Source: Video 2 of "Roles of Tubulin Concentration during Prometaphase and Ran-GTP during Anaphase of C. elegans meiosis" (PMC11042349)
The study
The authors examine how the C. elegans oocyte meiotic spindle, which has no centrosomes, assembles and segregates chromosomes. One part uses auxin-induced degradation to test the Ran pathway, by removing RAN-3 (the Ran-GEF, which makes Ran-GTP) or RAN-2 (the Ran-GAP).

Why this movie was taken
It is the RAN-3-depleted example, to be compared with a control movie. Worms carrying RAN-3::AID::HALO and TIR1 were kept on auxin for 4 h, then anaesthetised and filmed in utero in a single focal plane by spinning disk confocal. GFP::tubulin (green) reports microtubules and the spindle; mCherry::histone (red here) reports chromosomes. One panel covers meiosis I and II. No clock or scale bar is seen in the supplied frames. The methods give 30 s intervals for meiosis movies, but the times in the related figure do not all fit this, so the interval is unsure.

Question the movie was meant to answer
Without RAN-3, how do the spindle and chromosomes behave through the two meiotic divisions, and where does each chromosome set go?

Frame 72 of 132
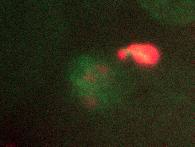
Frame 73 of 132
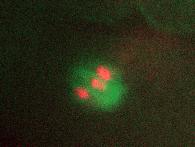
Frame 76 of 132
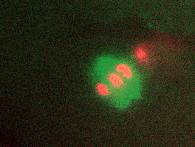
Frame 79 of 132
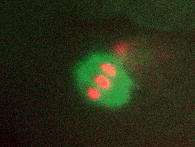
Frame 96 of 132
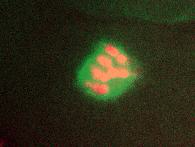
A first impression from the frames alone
Meiosis II spindle captures and aligns chromosomes from the supposedly discarded homolog set, apparently one at a time. Seen: a compact histone body lies outside the tubulin at frame 76. It is at the tubulin edge by 83, changes its long axis between 87 and 96, and ends parallel to the row. A second body appears on the polar side at 87 and touches the row by 90. More chromatin enters by 94-96. Inference: chromosomes left behind after anaphase I stay competent to attach and may bi-orient in a second spindle. The first joins at the lateral edge of the plate, not through a pole, which suggests lateral sorting. This implies failed first polar body extrusion and bears directly on chromosome fate without RAN-3. Focal change could reveal some bodies, but the continuous approach and reorientation of the end body are hard to explain by focus alone.

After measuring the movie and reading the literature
Second egg-cell spindle swallows chromosomes meant for discard
In this worm egg, chromosomes that should have been thrown away after the first division join the second division's spindle, which is the event the authors chose this movie to show.

What this movie cannot test comes first: no membrane marker, no kinetochore marker, one focal plane, one oocyte, and no matched control through meiosis II. Bi-orientation, failed membrane closure, entry of the entire set and the role of RAN-3 are therefore inferences.

Seen: after anaphase I the retained chromosomes gather microtubules while a bright partner mass stays outside the tubulin (frames 70-72). After a focus change, a row of three sits in a bipolar spindle. A separate body resolves beyond the row at 76, lies at or just outside the tubulin edge at 80-83 and is inside by 84. Its axis jumps from about 0 to about 30 degrees between 87 and 88 at all eight measurement settings, close to the row's direction. This is one body; before 84 it is nearly round and its axis wobbles, and after 91 its shape may include a neighbour. A second body is in the spindle by 83, earlier than reported, and a chromatin bar follows at 94-96.

The bulk signal is less helpful than it looks. Histone inside the spindle rises from 113,551 at 78 to 221,064 at 96, but outside loss is only a fifth of that gain, and half of the outside fall from 76 came before the body entered. Most new signal rose from other depths. Focus therefore explains some bodies, though not the one tracked from the edge.

Support also comes from media-5, where a compact outside mass is taken in and spindle peaks rise from 3-4 to 10-11; its genotype is unknown because content and caption differ. In media-8 the first polar body set stays outside. That is 1 of 2 testable movies; media-3 ends at anaphase I.

The event is already published. The caption of Video 2 says one anaphase I set merges into the metaphase II spindle, the text cites the movie for direct observation, and Fig. 2D counts 5/16 with auxin, 1/10 without and 0/14 without degron. The authors say 5/16 and 1/10 do not differ, and base the RAN-3 effect on post-meiotic embryos, 43/55 with one polar body. Failed extrusion with chromosomes released back is also known in other mutants.

Left over is detail: staggered entry and one turning body in one oocyte. Lateral-only entry is contradicted by later bodies. Real, but already reported.

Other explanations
1) Focus drift reveals retained chromosomes at other depths. For the whole event: about 5%. For some individual bodies: likely, because most of the added signal came from other depths. Against it as the full account: the end body starts at or outside the tubulin edge beside the partner set, enters and turns; media-5 reaches 10-11 peaks.
2) The end body is a lagging univalent, not a partner-set member: about 15% for that body. The knob at 70-72 fits either. It would not explain the rest of the mass.
3) The spindle grew around a nearly stationary set rather than pulling it in: about 35%, compatible with merging. For: a tubulin patch and bulge extend towards the haze at 80-83 and the mask grows. Not separable here.
4) Sperm DNA capture: under 1%; chromatin comes from beside the visible anaphase I mass. Such capture is known after katanin or KLP-7/ATX-2 loss.
5) Cause is imaging or strain background, not RAN-3 loss: cannot be excluded for this oocyte; the authors raise it.

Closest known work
Nearest: PMC11042349 (source, opened): same movie, same event, with counts; left as extra only staggered entry and one turning body. PMC7571700 (opened, passages): cls-2, klp-18 and mei-1 oocytes often fail first polar body extrusion and furrows can regress and release chromosomes into the oocyte; same route back, but alignment in the metaphase II spindle was not described in the passages read. PMC11288632 (opened, passages): meiotic spindle captures sperm DNA when it comes close; different chromosomes. PMC4412107 (opened, passages): lagging univalents biased to the first polar body; different event. PMC4481507 (abstract only): lateral microtubule bundles move chromosomes in these oocytes, so ordinary congression could suffice. PMC10569601, PMC10156168 (abstracts only): polar body extrusion.

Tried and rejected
Signal conservation as proof of transfer: came out against; inside gain is five times outside loss. Focus as the full account: disfavoured by the tracked body and media-5, not by bulk signal. Angle at one threshold: replaced by eight settings; the 87-88 step survives, earlier angles do not form a steady turn. Duplicate frames: none. Chromosome counting in the main movie: dropped because bodies overlap, are bi-lobed and saturated. media-3 as negative control: dropped, meiosis I only. Lateral-only entry: rejected from frames 83-96. Provenance: media-6, -7 and -8 hold content captioned one number earlier, so media-4 or media-5 is an extra file; both show merging and which is the captioned RAN-3 Video 2 is not certain.

